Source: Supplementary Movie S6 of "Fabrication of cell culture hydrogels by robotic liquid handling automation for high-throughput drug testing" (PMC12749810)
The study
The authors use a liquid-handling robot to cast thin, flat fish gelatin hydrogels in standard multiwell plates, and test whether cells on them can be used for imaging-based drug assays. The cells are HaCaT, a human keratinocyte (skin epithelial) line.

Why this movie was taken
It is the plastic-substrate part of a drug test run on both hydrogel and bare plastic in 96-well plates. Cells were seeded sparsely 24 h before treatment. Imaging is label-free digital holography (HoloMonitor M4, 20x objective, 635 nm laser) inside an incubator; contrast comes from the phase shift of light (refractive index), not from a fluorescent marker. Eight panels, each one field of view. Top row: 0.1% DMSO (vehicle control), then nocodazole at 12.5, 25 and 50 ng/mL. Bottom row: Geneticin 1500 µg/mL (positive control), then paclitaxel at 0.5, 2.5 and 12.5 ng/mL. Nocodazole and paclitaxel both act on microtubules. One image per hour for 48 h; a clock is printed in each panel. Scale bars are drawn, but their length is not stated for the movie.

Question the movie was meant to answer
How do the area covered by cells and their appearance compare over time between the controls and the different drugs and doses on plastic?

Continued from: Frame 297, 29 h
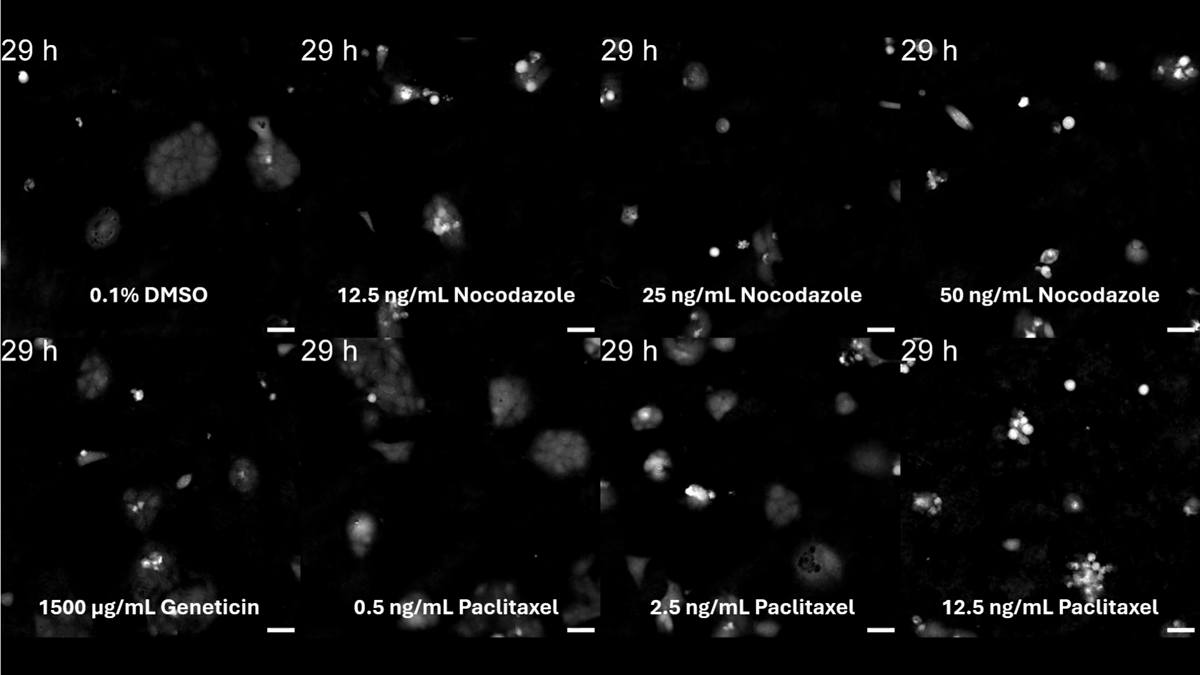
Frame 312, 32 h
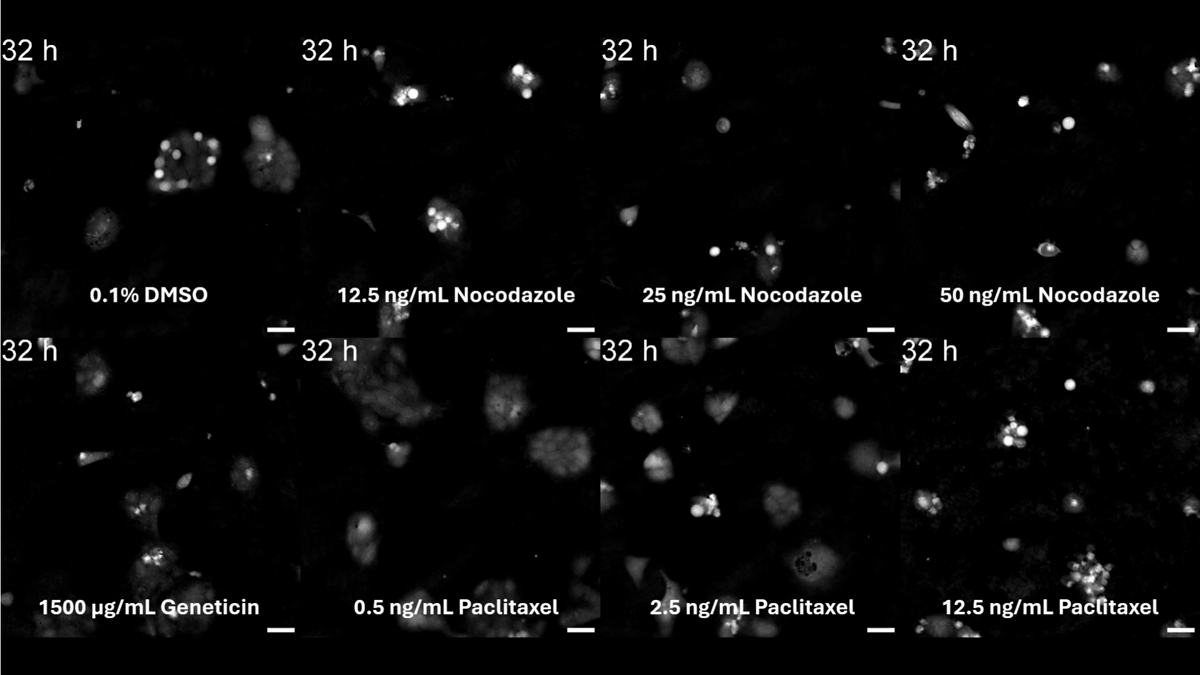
The larger DMSO island has begun a second collective rounding: flat at 29 h, it gains a few round bodies by 30 h, about five by 31 h and nine or ten by 32 h. The previous wave began near 12-13 h, so this is probably the clone's next mitosis, implying a cycle of about 17-18 h, faster than the daily rate assumed earlier. Bodies line the island's rim, where cells have more room, though some may be paired daughters; respreading would confirm this. The single DMSO cell that rounded at 22 h becomes two bodies at 30 h and flattens by 31 h, so even untreated mitosis can last eight hours here.

At 0.5 ng/mL, edge bodies again vanish within two hours. At 2.5 ng/mL, two islands flatten while the irregular mass separates into smaller bodies. At 12.5 ng/mL the clusters barely change, but the sphere that rounded at 20 h flattens at 32 h into one disc with nearly unchanged summed phase signal, so it probably slipped out undivided after about 12 h.

At 25 ng/mL nocodazole, one island cell rounds and stays round, while the adjacent clump fragments, supporting death. At 50 ng/mL, the irregular body passes the pointed cell and travels far, consistent with a loose or weakly attached cell. One Geneticin island extends a strand to its neighbour, though neither grows.

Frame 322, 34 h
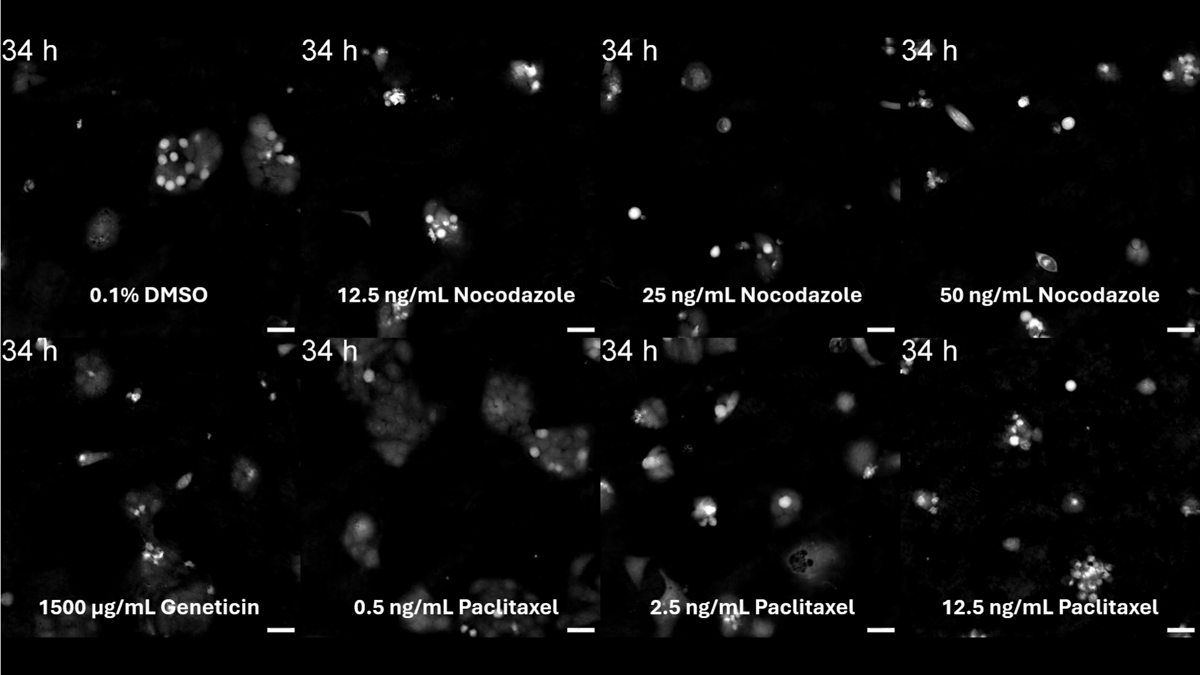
The larger DMSO island is partway through its second mitotic wave. Its right side has flattened and widened by 33 h while about eight to ten bodies stay round, mostly on the left, so the respreading expected of normal division has begun but is incomplete. The neighbouring island follows, going from one compact body to about four by 34 h, much as it lagged in the first wave.

At 0.5 ng/mL paclitaxel, growth still joins cells into larger islands: two now touch, the upper-left island reaches a nearby compact cell, and several cells round in the right-hand island. At 2.5 ng/mL, a large body rounds in a flat island by 33 h and persists, while a rounded cell elsewhere becomes small pieces, so entry and probable death coexist. At 12.5 ng/mL, one sphere in the upper cluster turns jagged at 33 h and gives way to a dim flat lobe.

At 12.5 ng/mL nocodazole, a large round body in the small upper-left group breaks into many smaller bodies at 33 h, favouring death, while the upper-right island starts to flatten, so neighbouring groups take opposite fates. At 25 ng/mL, a wedge-shaped cell rounds and stays round, probably newly arrested. At 50 ng/mL, the pointed cell repeats its shape cycle. Geneticin islands barely change.

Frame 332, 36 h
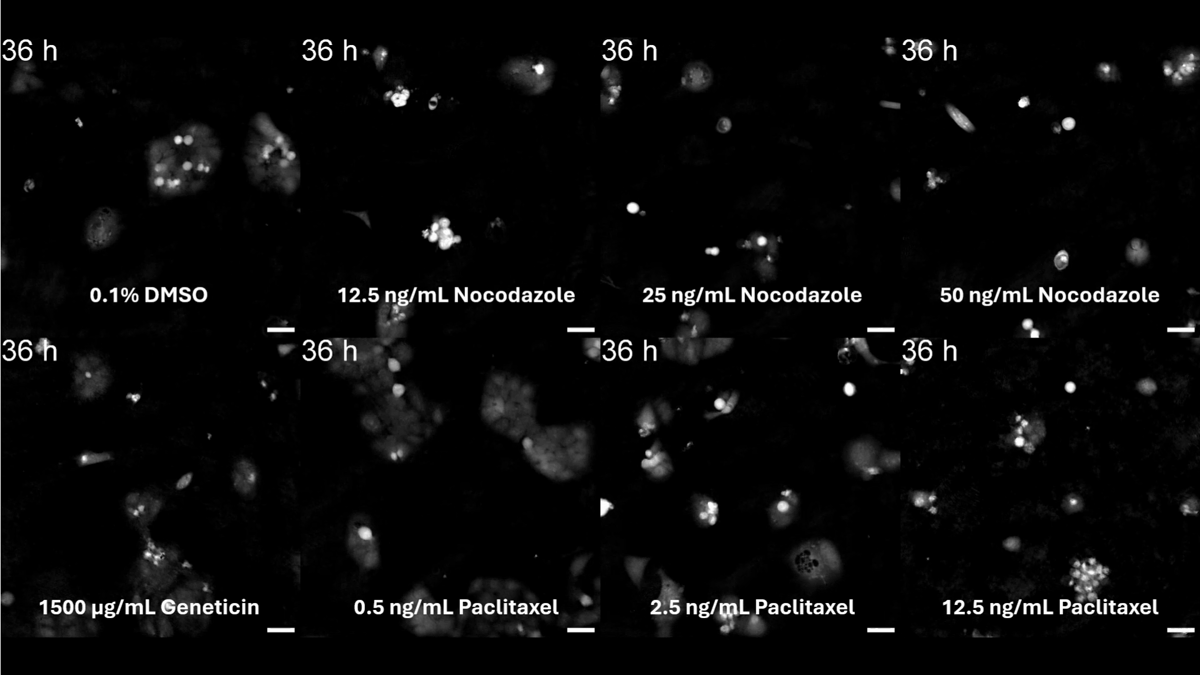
The DMSO and 0.5 ng/mL paclitaxel cells keep dividing and spreading. In 0.5 ng/mL paclitaxel, the right-hand island's round bodies are all flat by 35 h, and its contact with the neighbouring island broadens; new rounding follows at 36 h, including in the upper-left island. The larger DMSO island widens while its remaining round bodies become smaller and partly paired, as expected of daughters yet to respread.

In 12.5 ng/mL nocodazole, the lower island loses its flat base within an hour and stays a tight cluster, so its remaining spread cells probably rounded or lost adhesion; arrest and death both remain possible. The upper-right island instead completes its flattening and widens around one bright body, so most of its cells escaped rounding. In 25 ng/mL, a sphere round since about 25 h becomes a small-and-large dumbbell at 36 h, as in an unequal attempt to divide.

At 2.5 ng/mL paclitaxel, a single flat cell rounds by 35 h and stays round; it is the cell that left mitosis through three lobes at 15 h, and its summed phase signal is now nearly twice that of its first rounding, consistent with failed division and another cycle. The large flat cell with vacuole-like holes retracts its margin, possibly stress. At 12.5 ng/mL, one lobe of the upper cluster spreads flat, while Geneticin changes little.

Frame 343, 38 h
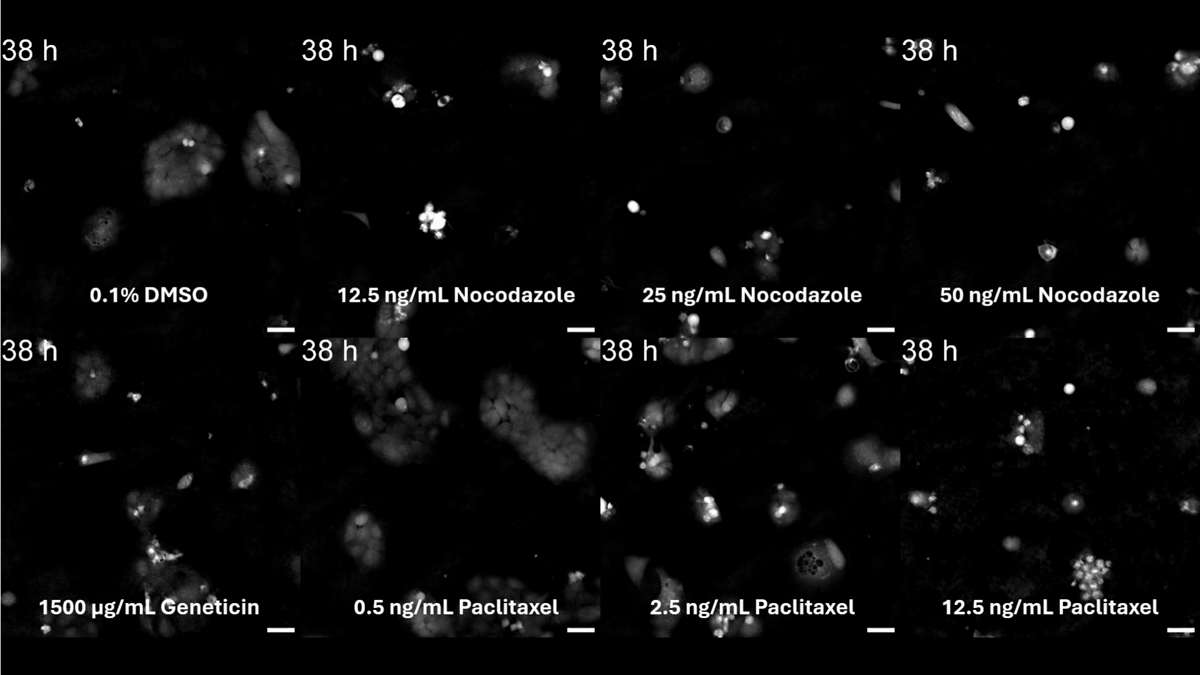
The DMSO cells are nearly out of their second collective mitosis. In the larger island nearly all round bodies flatten by 37 h, leaving a bright pair and a rim cell by 38 h, while the island widens; the neighbour flattens too. This is the respreading awaited since 32 h, and supports a wave interval of about 17-18 h, although the second wave was broader than the first.

At 0.5 ng/mL paclitaxel, the cell between the two right-hand islands becomes an apparent pair at 37 h, then flattens as the islands fuse across a broad front. Other round bodies vanish within an hour and new ones appear by 38 h, so division continues.

At 2.5 ng/mL, rounded cells lose thickness and respread; one passes through two lobes at 37 h that close into a single cell by 38 h, suggesting failed cleavage. At 25 ng/mL nocodazole, the dumbbell seen at 36 h likewise becomes one flat oval by 37 h, so about 12 h of rounding ends without two daughters.

The lower cluster in 12.5 ng/mL nocodazole stays tight and regains no base. A Geneticin clump turns jagged, probably injury or death. In 12.5 ng/mL paclitaxel the upper cluster's flat lobe widens further, so at least one cell there adheres and spreads again, while the lower cluster stays unspread.

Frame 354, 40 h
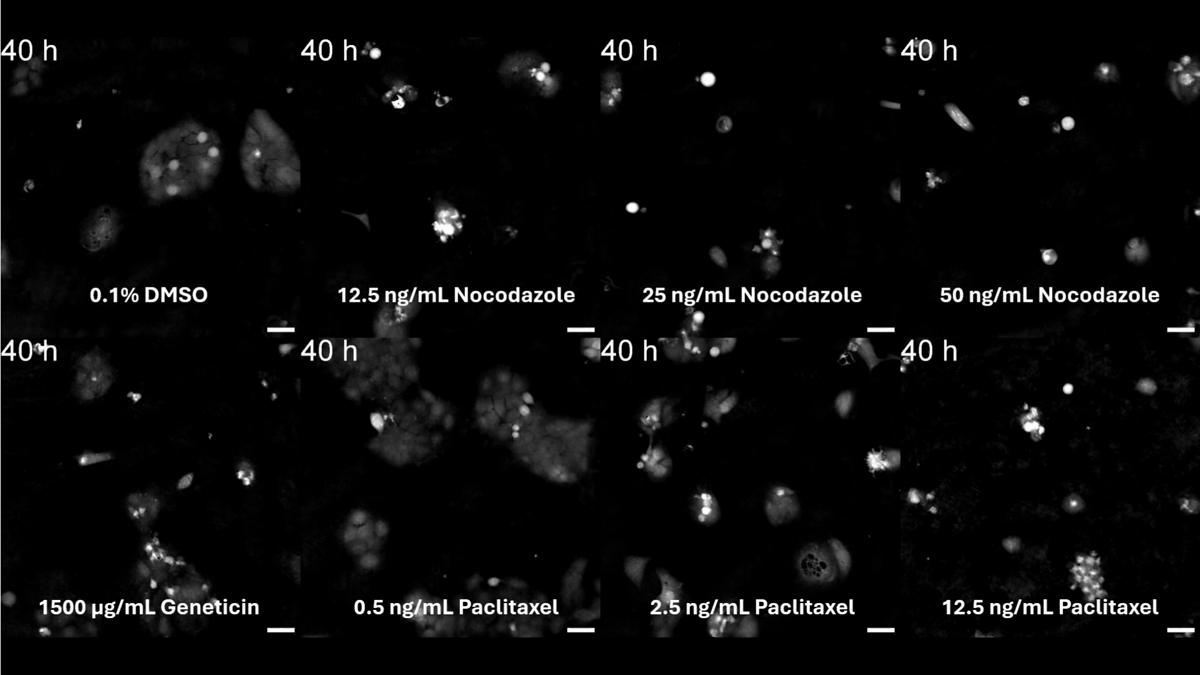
Even late in treatment, high-dose cells still leave the spread state, while division continues at the permissive dose. At 0.5 ng/mL paclitaxel, the cell at the junction of the fused islands rounds at 39 h and becomes a pair by 40 h, consistent with division; the rim body flattens as that edge widens. Fragments beside one upper-left cell suggest a death within the sheet.

The larger DMSO island rounds about five cells again by 40 h, outside its main wave, so its clonal timing is probably loosening.

At 25 ng/mL nocodazole, a disc that had stayed flat since the start becomes a sphere, probably entering mitosis. In 12.5 ng/mL, the tight lower cluster regains a visible flat margin, so some of its cells are spreading again. At 2.5 ng/mL paclitaxel, the large flat cell at the field edge collapses within an hour into a jagged mass. This is the cell that left rounding as a single thin disc at 22-23 h, so contraction with blebbing and death in the following interphase is likelier than simple mitosis. At 12.5 ng/mL, the upper cluster loses the base it had regained. The Geneticin clump scatters into small bodies and another cell condenses irregularly, strengthening the case for death.

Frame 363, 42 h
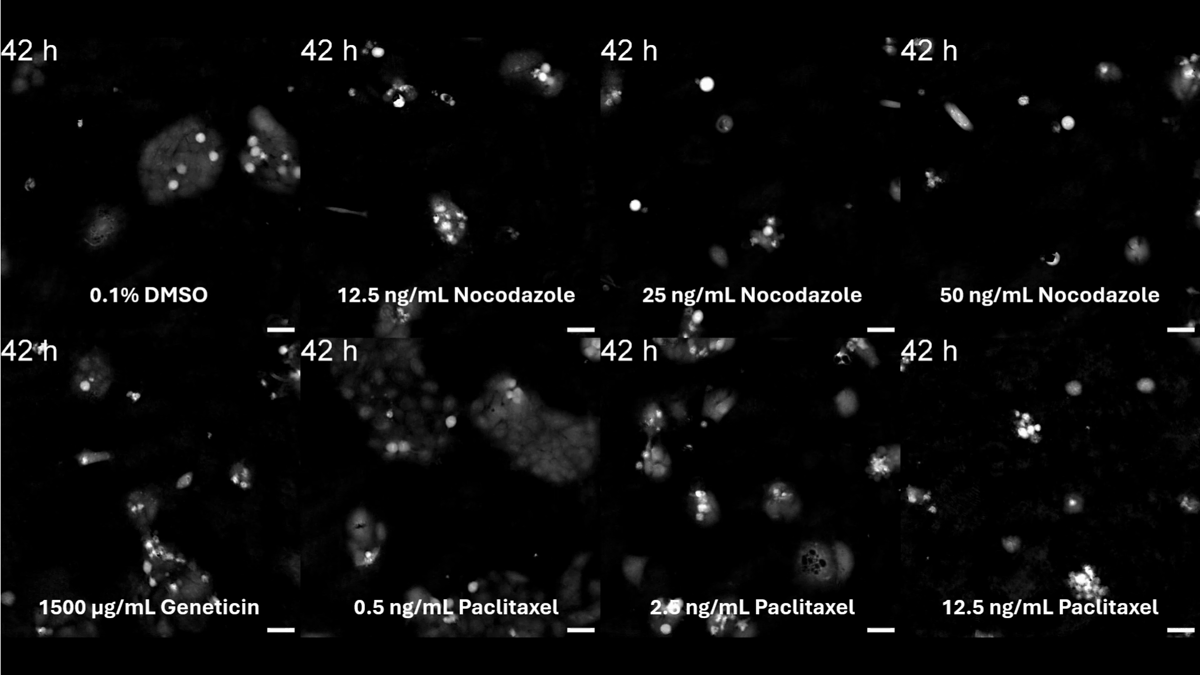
At 12.5 ng/mL paclitaxel, a second long-rounded cell leaves the arrested state: the upper sphere flattens into a wider, thinner disc by 41 h and stays that way, with no partner beside it and no fall in summed phase signal. Mitotic slippage is likely, as cyclin B1 can erode during arrest until mitosis cannot be sustained, without proper chromosome separation (PMC3006339). It is the cell that rounded at 25 h, making the hold about 16 h, against about 12 h for its neighbour. The lower cluster instead draws tighter, so exit and deterioration coexist.

The lower cluster in 12.5 ng/mL nocodazole spreads into an oval base with separate bodies on it, so some cells there remain adherent. At 50 ng/mL, the round cell that earlier cycled between shapes appears as a crescent at 42 h; the same crescent appeared at 39 h in a 25 ng/mL cell that was an intact sphere an hour later, so a phase-reconstruction failure is likelier than rupture.

The smaller DMSO island goes from one compact body to about six, probably a new division burst. At 0.5 ng/mL paclitaxel, the fused islands flatten while the upper-left island gains many thicker cells, only some clearly rounded. One Geneticin island rounds a single cell at 41-42 h, so mitotic entry is still possible there, but the islands gain little area.

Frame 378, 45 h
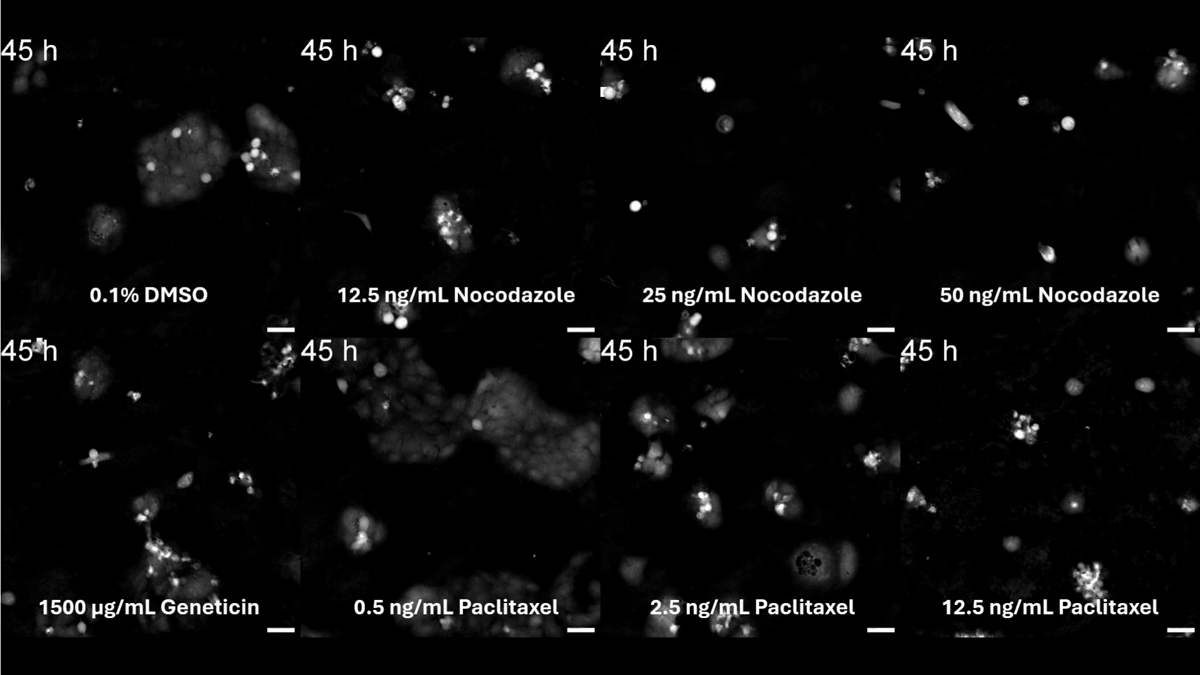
The 0.5 ng/mL paclitaxel cells are joining into one large island that still leaves about three-quarters of the field bare: the upper-left island's rim bodies flatten by 44 h, and its edge meets the right-hand island across a narrow bridge by 45 h. At the junction, one round body at 43 h becomes two at 44 h and one at 45 h, probably cells passing through mitosis, while new rounding appears deeper in the left island. DMSO islands also nearly touch, but the smaller keeps about five round bodies, so its burst is unresolved.

In 12.5 ng/mL nocodazole, the island at the lower field edge loses flat base as two large round bodies emerge by 44 h and persist, suggesting late mitotic entry and arrest. At 50 ng/mL, the crescent-shaped cell is compact at 43-44 h and pointed by 45 h, so it is intact, and the island at the field edge regains a broad flat base.

Geneticin clumps fragment further, and a lacy mass appears at the field edge around a rounded cell; yet in one island a cell rounds, shows two parts and flattens within about two hours of 44 h, so a few cells probably still divide. A clump in 2.5 ng/mL paclitaxel shrinks, favouring death. The lower cluster in 12.5 ng/mL paclitaxel loosens again into smaller bodies, reversing its tightening.

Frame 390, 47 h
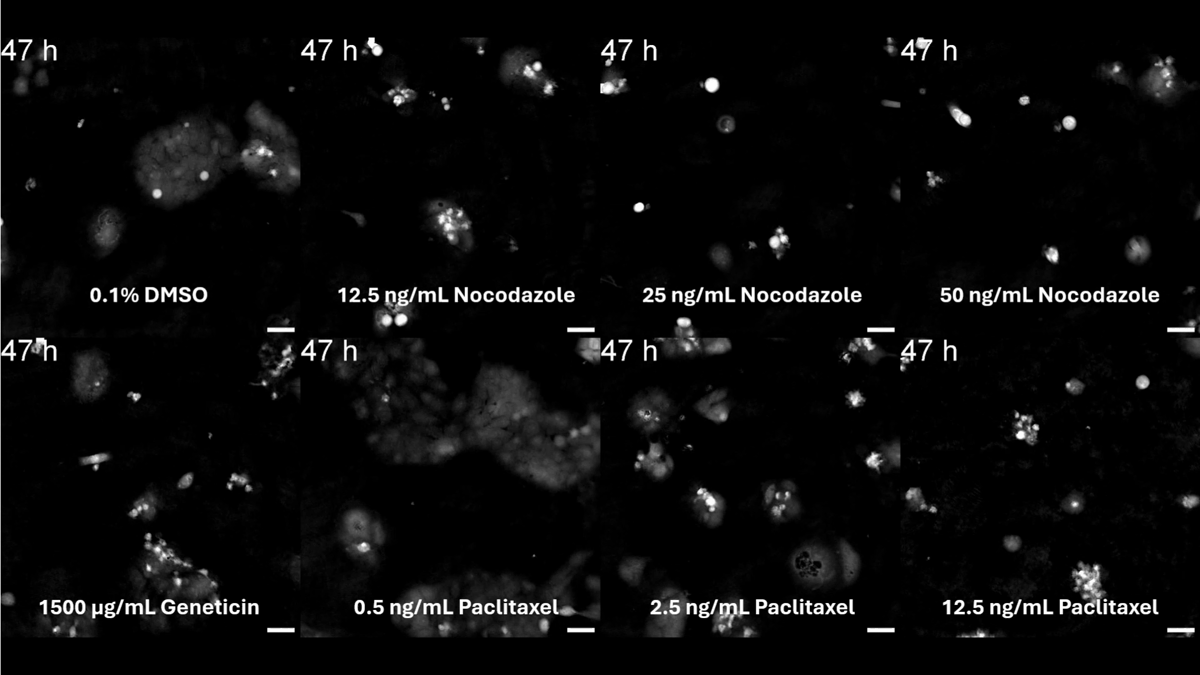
The 0.5 ng/mL paclitaxel cells still complete rounding promptly, so division keeps feeding growth: a junction cell and a rim cell that are round at 46 h have flattened by 47 h, and the bridge there broadens as new bodies appear deeper in the right-hand island. The smaller DMSO island's round bodies, some held for five or six hours, give way at 47 h to flat area plus jagged bright remnants. The burst was therefore probably mitotic for some cells and fatal for others, and the two islands now meet.

At 2.5 ng/mL, a flat cell condenses within an hour at 46 h and is jagged by 47 h, favouring death; this cell had already left rounding twice as a single cell, so it probably died after repeated failed divisions. Another island's bright bodies spread into several lobes, possibly abnormal exit. At 12.5 ng/mL, the disc that slipped out at 32 h becomes a sphere again about 15 h later, either a second mitotic entry or loss of adhesion.

At 25 ng/mL nocodazole, a small island loses its flat base and rounds into a tight cluster, while spheres elsewhere stay round without shrinking. At 50 ng/mL, the edge island sends flat processes outward, so it is adhering rather than dying. The two round bodies in 12.5 ng/mL persist, consistent with arrest. A Geneticin clump loses the strand to its neighbour, suggesting failing adhesion.

